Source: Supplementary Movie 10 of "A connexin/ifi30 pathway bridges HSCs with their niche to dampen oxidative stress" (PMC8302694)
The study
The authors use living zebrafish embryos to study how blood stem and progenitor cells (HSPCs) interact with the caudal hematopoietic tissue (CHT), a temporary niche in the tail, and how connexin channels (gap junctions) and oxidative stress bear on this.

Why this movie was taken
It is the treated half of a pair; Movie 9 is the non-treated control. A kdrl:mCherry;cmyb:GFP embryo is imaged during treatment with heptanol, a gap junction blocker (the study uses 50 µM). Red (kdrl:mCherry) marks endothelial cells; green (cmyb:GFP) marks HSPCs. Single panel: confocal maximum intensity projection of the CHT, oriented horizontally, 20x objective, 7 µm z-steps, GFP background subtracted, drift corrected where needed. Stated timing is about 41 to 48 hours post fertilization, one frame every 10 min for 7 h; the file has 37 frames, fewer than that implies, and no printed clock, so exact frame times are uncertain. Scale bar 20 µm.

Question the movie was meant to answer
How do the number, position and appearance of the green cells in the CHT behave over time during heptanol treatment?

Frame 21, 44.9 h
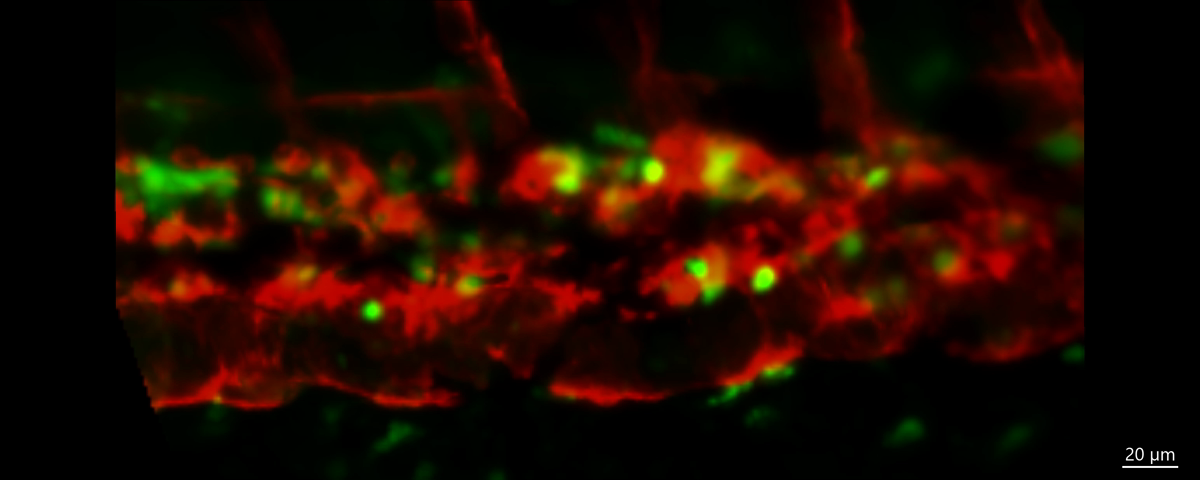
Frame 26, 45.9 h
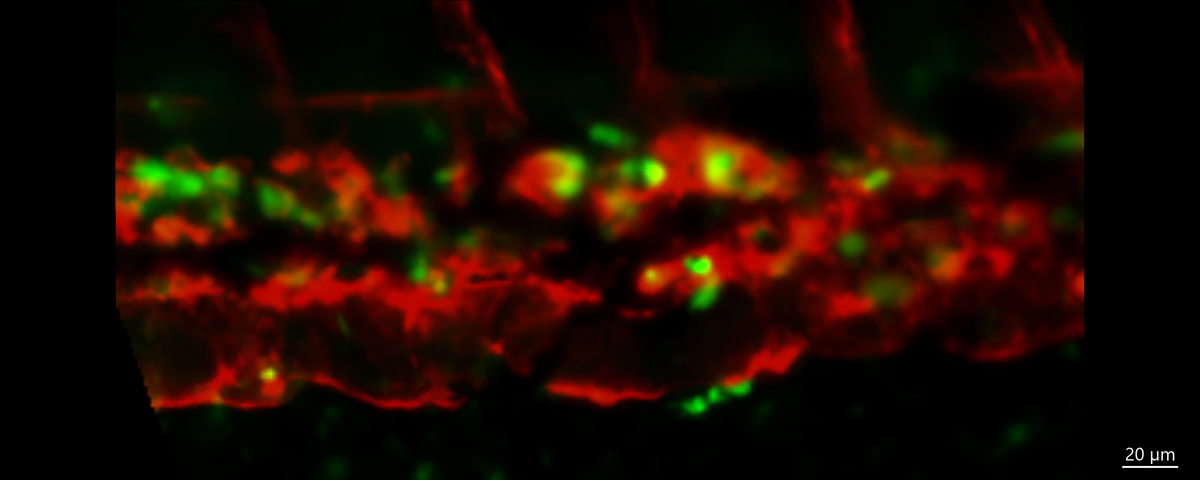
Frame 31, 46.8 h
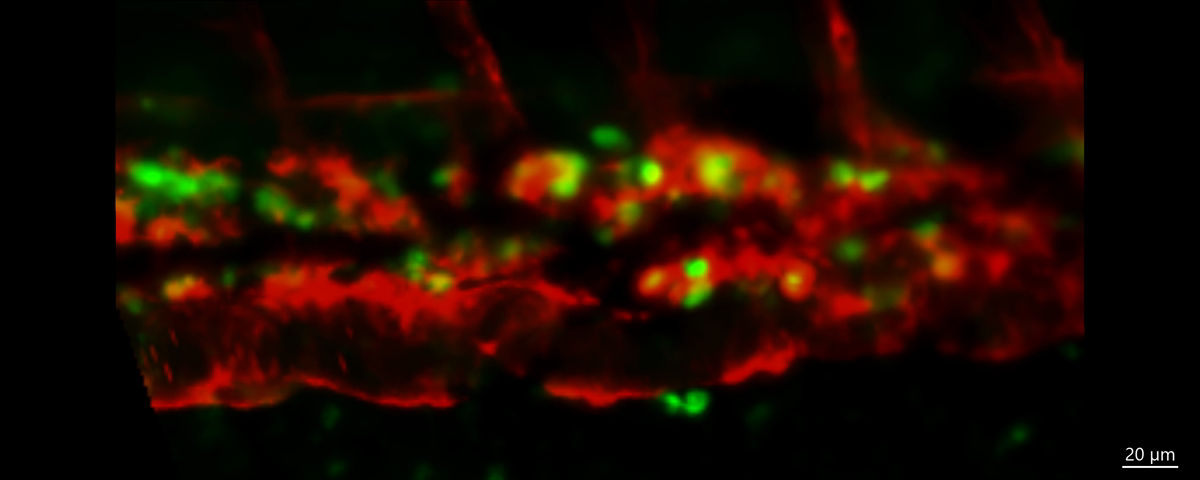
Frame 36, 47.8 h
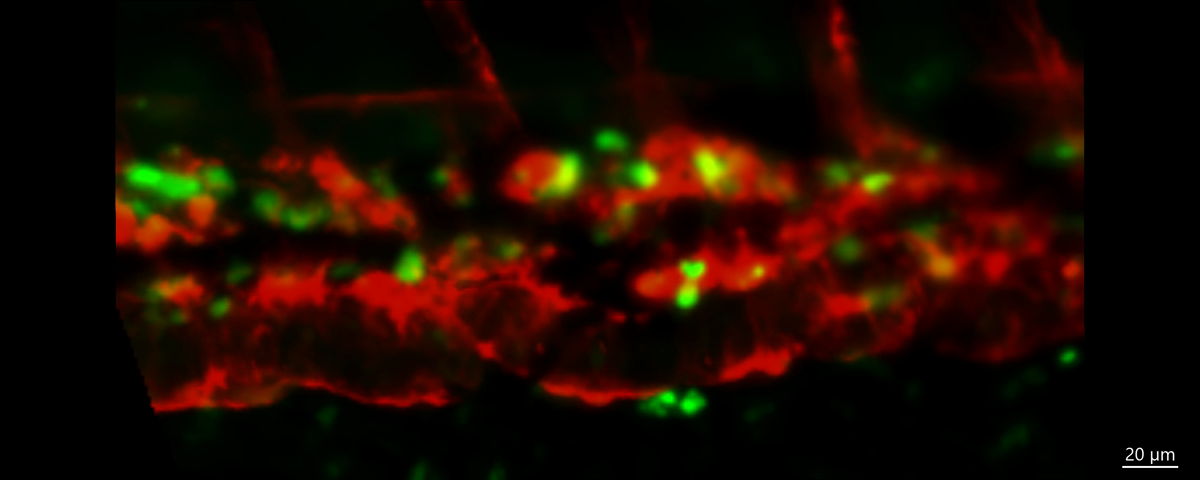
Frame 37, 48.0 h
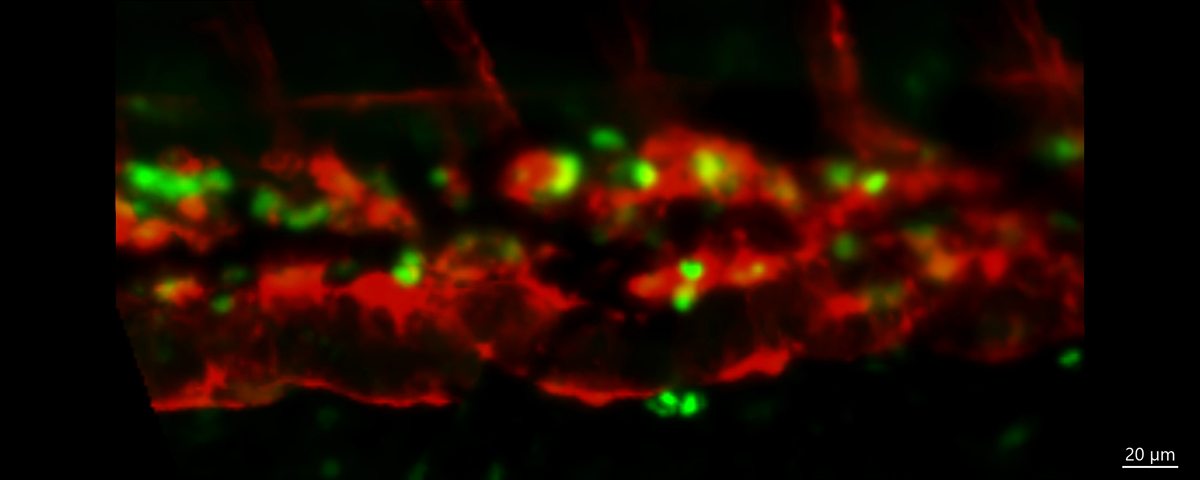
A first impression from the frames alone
An mCherry-rich body with shifting GFP foci reverses direction on the vein floor. Seen: a round mCherry body with a small bright GFP focus is present at 45.5 h, and the focus changes side by 45.7 h. The pair drifts toward the presumed anterior to 46.4 h, then at 46.6 h lies further back with several GFP foci, and is gone by 46.8 h. Inference: backward displacement against presumed flow suggests active crawling, and multiple GFP inclusions fit a phagocyte carrying HSPC and endothelial material better than passive debris. Known from other zebrafish work: macrophages in this tissue contact HSPCs and may take up part or all of them (PMC9524573). A separate arriving body at 46.6 h remains possible.

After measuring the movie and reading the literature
Red body with green fragments in vein
In one drug-treated zebrafish tail, a round red body on the vein floor was accompanied for about an hour by small bright green pieces, perhaps a scavenger cell holding blood stem cell remains, but its identity was not tested and the claimed backward crawl rests on one frame that may show a different body.

Blood stem cells dying in the embryonic tail must be cleared. In one heptanol-treated embryo, a round red body about 10 µm wide lies on the vein floor in 7 of 7 frames from 24 to 30 and is absent just before and after, with bright green beside or inside it. Green changes side between frames 24 and 25, then its centroid drifts left by about 20 µm to frame 29. Image drift is below one pixel. This part stands, with one caution: at the first step red moved right while green moved left, and red is clipped afterwards.

The reversal is one step in one track and is not confirmed. At frame 30 green lies about 9 µm back to the right, but its total, steady at 28,900-35,900 for six frames, jumps to 58,300. A second body, new uptake, or pieces coming into view would all fit. Flow toward the left is inferred from other bodies entering at the right edge. Crawling against flow is untested.

What is it? No macrophage or death marker was imaged, so identity is inference. The green focus is 4.3-5.4 µm wide in 7 of 8 crops from three sites in this movie, the exception including neighbouring GFP, and 8.1-12.4 µm in all 6 crops of two-colour cells from Movies 9, 1 and 2. So it does not look like an intact labelled stem cell. The crops were picked by eye. The other two sites are a central red body whose focus comes and goes and red bodies with weaker green arriving from the right. Movie 9 has one mixed cell with diffuse green. The dark hole beside the floor body is ordinary tissue background, seen without the body too.

A phagocyte with stem cell remains is the leading reading (about 50%), but dying cell fragments stuck to the wall are close behind (about 32%). One treated embryo cannot show a drug effect.

The source paper shows more TUNEL-positive stem cells under heptanol (Fig. 6) and falling counts (Supplementary Fig. 15d); I found no account of uptake in the passages read. Macrophages that nibble or engulf these cells in this tissue are published (PMC9524573). What remains is the gap-junction-block setting and the strong red content, neither shown to matter. It is at most a new case of a known process; a macrophage reporter and one-minute imaging would decide.

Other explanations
1. Dying HSPC or a cluster of apoptotic fragments on the endothelium, not inside a phagocyte (about 32%). For: condensed, several green pieces, sudden disappearance, TUNEL-positive HSPCs in the paper; HSPCs come from kdrl-positive endothelium and can inherit mCherry; red and green move separately between frames 24 and 25. Against: red and green stay close over five intervals; PMC9524573 found almost no apoptotic HSPCs outside macrophages, in untreated fish.
2. Intact HSPC or blood cell doublet rolling on the floor (about 13%). For: whole green cells lodge on the floor in Movies 9 and 1. Against: focus about 4.5 µm here, 8.1-12.4 µm there.
3. Other, including z-motion or projection artefact (about 5%). For: 7 µm steps; combed streaks of fast cells at frame 23. Against: six consecutive frames with stable registration.
Separate question, whether frame 30 shows the same body: different or additional body about 60%. For: GFP nearly doubles, sampling is about 10 min, other red bodies arrive from the right. Against: same pocket and a similar main focus.

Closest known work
PMC9524573 (opened, passages read): macrophages in the zebrafish CHT contact HSPCs, take small pieces ('grooming') or engulf them whole ('dooming'), also with cmyb:GFP, linked to ROS and Calreticulin. Same: tissue and HSPC fragments in another cell. Differs: macrophage reporter, mostly later stages, no gap junction block, low engagement with endothelium. Left as possibly new: the heptanol setting, 41-48 hpf, and the strong red content; none of these is shown to matter here.
PMC5105072 (opened, passages read): CHT macrophages eat bacteria and dying macrophages and carry large fluorescent foci. Differs: infection, other cargo.
PMC8302694 (source, opened): heptanol raises HSPC apoptosis; no engulfment found in passages read.
PMC8485030 (not opened, abstract opening): monocytes patrol the luminal endothelium. Differs: motility review; no HSPC cargo in the opening seen.

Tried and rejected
Drift: rejected, shifts under 1 px. Focus change: not favoured, since surrounding endothelium looks the same by eye in frames 23-31. Vacuole in the floor body: withdrawn, because the dark pocket is there without the body at frames 23 and 31. Tracing to an earlier source: a faint yellow spot at frame 22 and combed red-green streaks below the floor at frame 23, to the right; continuity not shown. Automatic detector: found the target in frames 24-29, missed frame 30, and hit many ordinary HSPCs in Movies 10, 9, 1 and 2; its printed output was cut off during Movie 2, as was that of an earlier detector before Movie 9. No rate per movie was therefore claimed.

